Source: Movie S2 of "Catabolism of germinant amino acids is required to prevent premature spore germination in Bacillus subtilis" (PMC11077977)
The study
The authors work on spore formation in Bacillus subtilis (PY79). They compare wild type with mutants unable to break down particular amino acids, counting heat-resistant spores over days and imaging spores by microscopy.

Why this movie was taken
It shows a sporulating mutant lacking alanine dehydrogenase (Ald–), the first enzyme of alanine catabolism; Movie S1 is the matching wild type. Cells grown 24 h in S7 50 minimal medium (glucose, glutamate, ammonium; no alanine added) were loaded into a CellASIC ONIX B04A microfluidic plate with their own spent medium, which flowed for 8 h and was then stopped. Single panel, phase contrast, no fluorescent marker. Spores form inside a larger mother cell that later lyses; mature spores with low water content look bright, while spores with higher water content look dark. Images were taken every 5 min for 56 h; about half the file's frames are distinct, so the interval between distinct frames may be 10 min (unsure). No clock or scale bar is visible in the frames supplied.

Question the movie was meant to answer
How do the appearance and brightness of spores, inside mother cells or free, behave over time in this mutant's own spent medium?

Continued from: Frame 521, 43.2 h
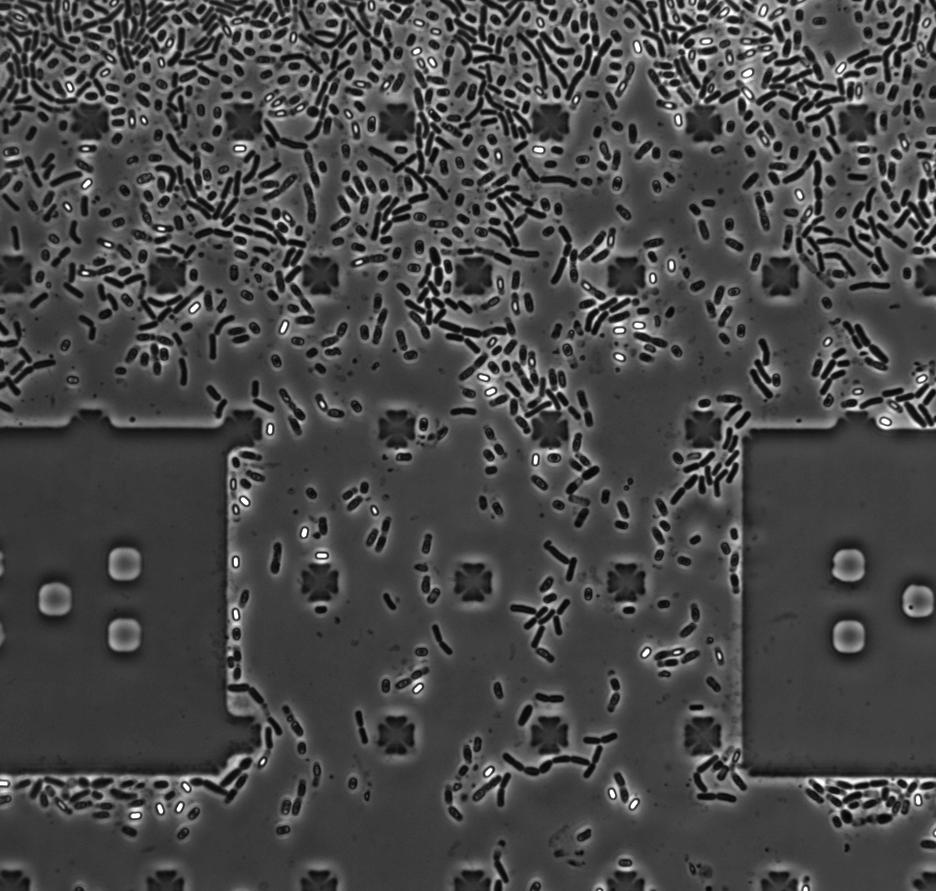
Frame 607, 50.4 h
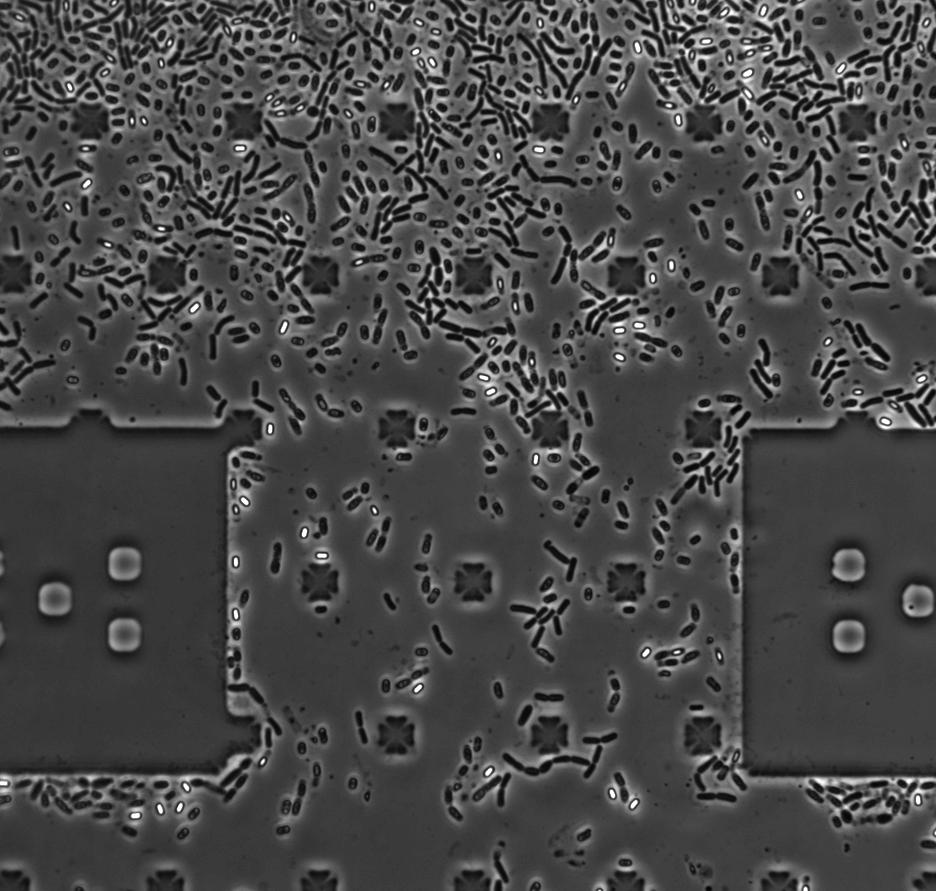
Mother-cell breakdown continues, but here it frees no bright spore. Beside the left chamber's lower corner, a cell in a short chain breaks up between 46.2 and 46.8 h. It leaves a pale wall remnant, granular debris and a dark oval nearby. The oval is probably its forespore, pushed aside as the wall gave way, though it could have drifted in. If it is the forespore, it was already hydrated at release, through early germination or because it never finished maturing. Autolysins can therefore dismantle a mother cell whether or not its spore is still dehydrated.

A few forespores still darken in intact mother cells, less than one an hour. One just below the dense zone, near the left chamber's upper corner, goes dark between about 48 and 49 h, which again fits rehydration before release. Bright free spores along the left chamber's side wall do not change, so even now many spores remain dormant in the same medium.

Anchored vegetative chains show no clear growth, and several rods now fade within their outlines, in the zigzag chain below the central cluster and in a chain near the right chamber, so starvation is killing some of them. No darkened spore visibly elongates.

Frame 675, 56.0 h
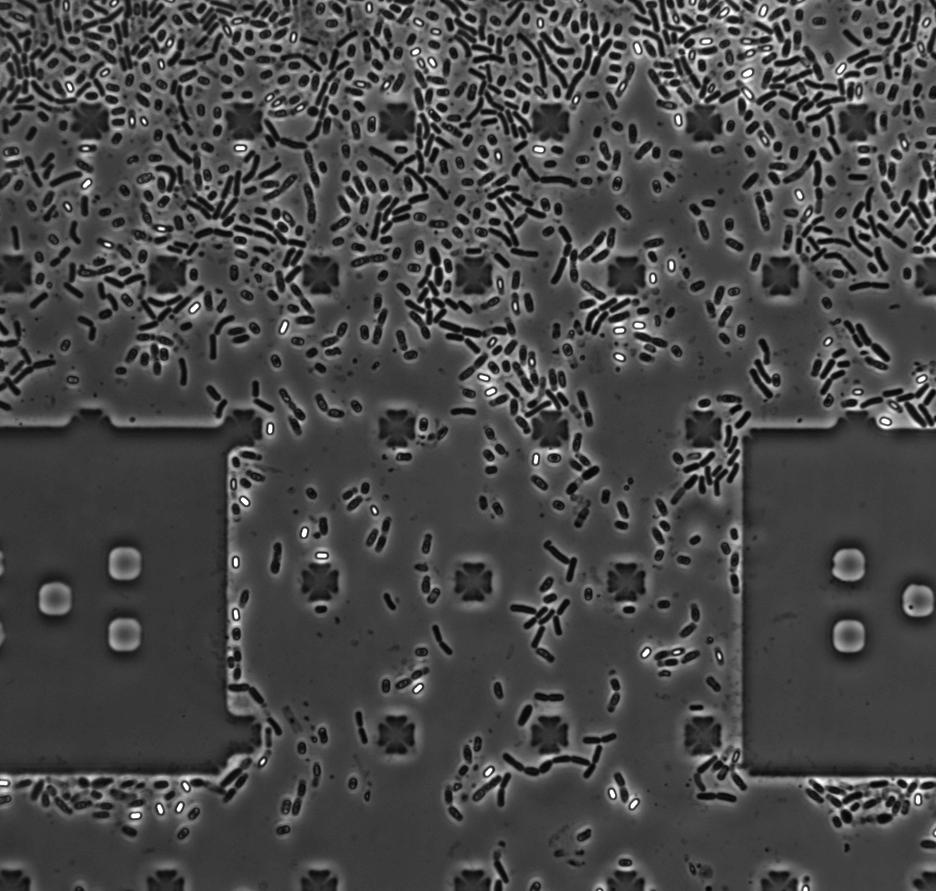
The population ends the movie almost arrested, with rehydration reduced to rare single events. In the dense zone, beside the left-centre pillar, a bright forespore at one end of a still-intact mother cell goes dark between 50.4 and 51.0 h and stays dark to 56.0 h. The mother cell does not lyse, so the core has probably taken up water before release, through premature germination or a failure to hold its dehydrated state. Near 52.5 h a small, dimmer spore against the left chamber's wall below its upper corner goes dark as well.

The brightest free spores in the central cluster and along the left chamber's side wall do not change. After two days in the same medium they remain dormant, so any alanine signal is still below their threshold or is being inhibited.

Vegetative chains show no clear growth, and darkened spores remain short ovals, as expected if the medium can trigger germination but cannot fuel outgrowth. This movie does not measure alanine. In the companion movies, wild-type spores, and Ald– spores in a Ger– background, stay almost all bright over the same days, so the darkening depends on losing Ald and on the germinant receptors.

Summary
In sporulating *B. subtilis*, each mother cell builds a spore whose core becomes refractile as it loses water, then lyses to release it. At 0 h, the Ald– culture mixed dark rods, mother cells with bright forespores and a few free bright spores. For the first several hours some dim forespores still brightened and some mother cells released bright spores (by 3.5 h, near 13 h, and once after 22 h). The dominant change, from the first hours, was that forespores went dark inside intact mother cells, each within about 10–20 min. Roughly ten an hour did so across the field until about 16 h, two or three an hour from 22 to 36 h, and fewer than one an hour after 43 h. Later mother-cell breakdown mostly left short dark ovals. Free spores darkened singly from about 3.5 h. Pre-existing rods grew and divided, mostly between 5 and 22 h, nearly stalled by the mid-30s, and some faded and lysed from about 38 h. No darkened spore visibly grew out. A bright minority persisted to 56 h.

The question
The movie answers the descriptive question clearly. Spores appear, but most do not stay bright: forespores lose refractility before release, mainly in the first day, and some free spores darken later. Strongly bright objects in the field fell by more than half between about 9 and 56 h. A minority, including spores along the left chamber's side wall, remain bright to the end, and darkened spores keep their outline.

The companion movies narrow the cause. In wild type the number of strongly bright spores fell by less than a tenth over 56 h, with few abrupt darkenings. In the Ger– Ald– strain almost none darkened, and mother cells lysed to leave bright free spores. So the loss needs both the absence of Ald and the receptors missing in Ger–. That favours premature, receptor-driven germination over simple failure to build a dehydrated core. There is precedent: loss of SpoVAA or SpoVAB causes premature germination that deleting *gerA* suppresses [PMC11841064]. Unconsumed alanine acting through GerA is the likely trigger, but alanine was not measured, each strain is seen in one field at its own cell density, and complementation is not shown here.

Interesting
1. Spores already free and bright at 0 h stay bright more often than forespores still enclosed then. In one patch beside the left chamber, six of seven free spores were bright at 56 h, but only about two of fifteen enclosed forespores were clearly bright at 22 h. Early spores may mature before germinant accumulates, or the mother cell may expose its forespore to more alanine. Poor germinability is a less obvious reason, since early spores germinated faster on L-alanine in other work [PMC5754360]. Confidence is moderate, from a small count. Tracking each spore from release while measuring alanine in cells and medium would separate these.

2. Darkened spores stay short, two of them for over a day. They may be germinated but unable to fuel outgrowth; in earlier work Ald supported outgrowth on alanine without changing germination frequency [PMC5754360]. They could also be dead. The arrest is fairly certain for the spores followed; its cause is not. Adding glucose plus amino acids, or pyruvate, with a viability dye, would test this.

3. Rods grew in spent medium while neighbours sporulated, then stopped. Some rods also grew in the Ger– Ald– movie, so such growth does not need germinating spores. Lysing mother cells may feed them, or residual nutrients may suffice. The growth is clear; the source is a guess. Comparing continuous with stopped flow, blocking mother-cell lysis, and labelling lysis products isotopically would test it.

